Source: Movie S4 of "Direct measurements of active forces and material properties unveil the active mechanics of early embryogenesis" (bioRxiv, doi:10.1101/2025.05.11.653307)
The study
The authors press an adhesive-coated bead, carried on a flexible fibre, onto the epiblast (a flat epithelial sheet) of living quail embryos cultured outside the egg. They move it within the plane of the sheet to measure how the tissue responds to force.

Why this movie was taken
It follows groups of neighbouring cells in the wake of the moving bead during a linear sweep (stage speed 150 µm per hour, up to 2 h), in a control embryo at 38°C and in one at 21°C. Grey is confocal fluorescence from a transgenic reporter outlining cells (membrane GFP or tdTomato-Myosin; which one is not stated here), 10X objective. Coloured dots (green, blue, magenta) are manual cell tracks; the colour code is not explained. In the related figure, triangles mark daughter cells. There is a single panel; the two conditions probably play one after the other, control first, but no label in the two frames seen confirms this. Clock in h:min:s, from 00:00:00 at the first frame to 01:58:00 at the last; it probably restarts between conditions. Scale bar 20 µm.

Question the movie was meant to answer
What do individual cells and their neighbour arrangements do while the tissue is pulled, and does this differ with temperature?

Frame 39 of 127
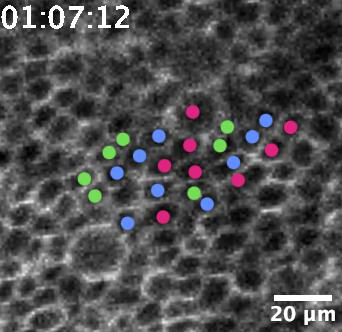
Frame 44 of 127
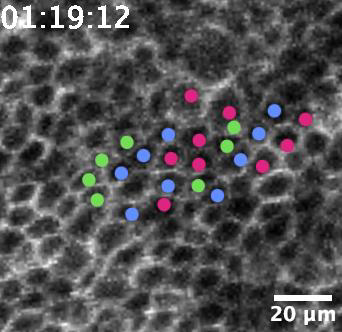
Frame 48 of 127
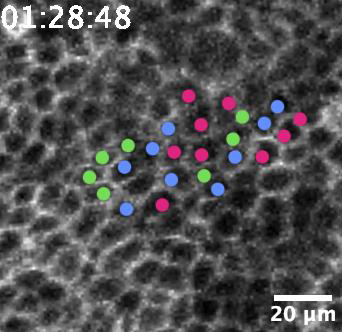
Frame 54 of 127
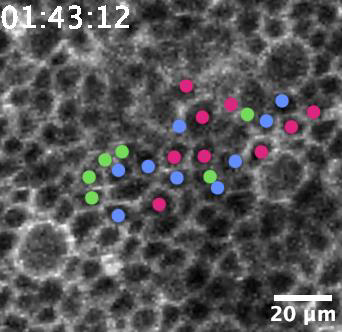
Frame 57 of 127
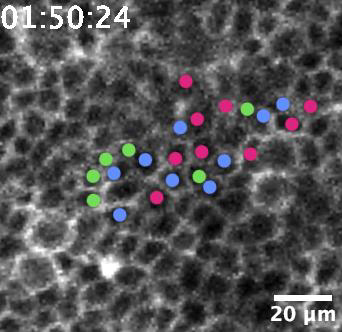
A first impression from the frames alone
Fast stretching is followed by an abrupt arrest without recoil. Seen: the long axis grows from about 65 to 77.5 µm between 01:07 and 01:19, the fastest stretch in the movie, then barely changes (75-80 µm) to 01:50, although the stage is nominally still moving. The group does not shorten and widen as a released elastic sheet would. Inference: local load was lost (bead slip, or the bead moving out of range) after strain had become plastic, or strain shifted to tissue elsewhere, or the patch reached a jammed or strain-stiffened state. The arrest follows a tracked division and widespread loss of neighbours, so a yielding episode that spent the local stress is another possibility.

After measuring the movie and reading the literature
Stretching slows because the pulling had ended
In the one warm embryo shown, the tracked patch slows its stretching at about the time the bead pulling it reaches the end of its run, which the movie hides because its clock disagrees about 1.7-fold with the companion movie of the same embryo.

In Movie S4 a patch of warm epiblast seems to stretch hard and then stop while the stage still pulls, which would suggest lost grip, yielding or jamming.

The limits come first. This is one patch in one warm embryo. Stage position and fibre force are not available for it, no tension test exists, and the last eight frames lie beyond the companion movie.

Following the dots, I see steady stretching rather than a late burst: 73 µm at 01:07, 77 µm at 01:19, with faster shear earlier. The slowdown is real: 0.49 to 0.19 per hour on the movie's clock, with a break near frame 41 (interval 36-46). Extension along the pull falls to about zero, but oblique shear continues. There is no spring-back.

The same patch appears behind the bead in Movie S3's control panel. Each warm S4 frame spans two S3 frames (slope 1.96±0.02), or 4 minutes on the S3 clock rather than the stamped 2.4; the cold half, tested identically, pairs one to one. The strain break then falls at 121 minutes. Sweeps are stated to last up to two hours, and this bead slows from 6.2 to 0.95 µm per frame, fitted break 130 minutes.

A test needing neither dots nor pairing agrees. Tracked within S3, 8 of 9 control patches, including all 5 trailing ones, slow after the bead stops. Seven patches at 21°C, where the bead keeps moving, change little (late/early ratio 0.75 to 1.17). I infer that the pull ended.

The bead does not explain everything. Just after the stop its speed is 21% of before, but the patch shears at 63% of its earlier rate, so endogenous flow or residual pull probably contributes. Two trailing S3 patches keep more than half of their extension along the pull. Movie S1 is only weak support: 7 of 9 trailing or flanking patches are slower after the stop than over the sweep, and 2 are faster.

Absence of recoil is not evidence of plasticity: the fibre stays bent and the bead creeps forward (Fig. 2d). When force is zeroed, in Movie S2, the bead recoils about a third of its travel (Fig. 3e). The first reader listed lost load among the options; yielding, slip and jamming are not needed but are not formally excluded.

Which clock is wrong is untested. S4's implies about 310 µm/h for the bead, S3's about 185, against a nominal 150; and the 21°C bead still moves at 152 minutes. If S3 timing holds, Fig. S3 compares about 184 minutes of control with about 118 at 21°C. Near matched time, in this one pair of patches, control strain is still double (0.56 against 0.28) and neighbour loss about 27% against 12%, so the paper's contrast remains.

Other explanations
Probabilities are for main cause and, with the best explanation, sum to about 1.
1. Yielding or plastic release after division (0.03). For: the one tracked division separates at frame 42. Against: the bead slows too, patches elsewhere in the embryo slow (8 of 9), and initial-neighbour loss is gradual (13% at frame 31, 27% at 41, 26% at 44, 32% at 50, 35% at 57; Delaunay proxy).
2. Bead slip (0.02). For: would drop local load. Against: the bead nearly stops rather than jumping ahead. Adhesion not measured.
3. Patch leaves the strained zone as the bead moves off (0.04). For: the bead draws away. Against: shear per S4 frame holds steady (0.0169, 0.0211, 0.0185) while the bead moves steadily. S1 gives no clean test: one near patch falls early (0.128 to 0.061/h) and others rise.
4. Jamming or strain stiffening (0.02). For: a plateau. Against: no slowing is resolved before the bead slows; the break interval (frames 36-46) is wide, so a small early effect is not excluded. No tension test exists.
5. Tracking artefact (0.01). Against: all resamples keep the slowdown, and S3 tracking reproduces it without dots.
Contributor: endogenous flow or residual fibre pull drives the remaining shear; not separated.

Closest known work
Nearest: the source preprint 10.1101/2025.05.11.653307 (opened; no PMC id used). Same: tip slows when the stage stops and creeps forward without recoil (Fig. 2d,e). Differs: no patch strain, no mention of the timing mismatch.
PMC10259510 (opened, keyword passages only): cantilever loading of chick body axis with imaging; the passages read give no strain-after-stop curve.
PMC7500532 (abstract only): relaxation and recovery of stretched microtissues in vitro.
PMC10344780 (abstract only): cell dynamics and fluidity in mouse neuroepithelium.
What is left as new: only the S3/S4 timing mismatch for one embryo, a data-labelling point rather than biology.

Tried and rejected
- First draft said 9 of 9 S1 patches slow at the stop with none slowing before. Narrowed: 9 of 9 are slower than in the last 24 min of the sweep, but against the sweep from 30 to 120 min only 7 of 9 are slower (one barely, 0.092 to 0.081/h) and 2 are faster. Free break fits fall at indices 46-76 (stop = 60) and two turn upward. The patches overlap in one embryo, and 3 of 3 patches ahead of or beside the bead are faster after the stop. S1 is weak support.
- One of 9 S3 control patches speeds up (0.0005 to 0.0024), and two more left the field.
- Strain against bead displacement, r = 0.998: two rising curves, not counted as proof.
- Coarse template matching gave poor late timing; redone finer. Pairings 1.0, 1.2, 1.5, 1.8 and 2.4 score below 2.0 in all three windows, narrowly in the last.
- Some cold tracks fragment where same-colour dots overlap, so cold neighbour counts are approximate.

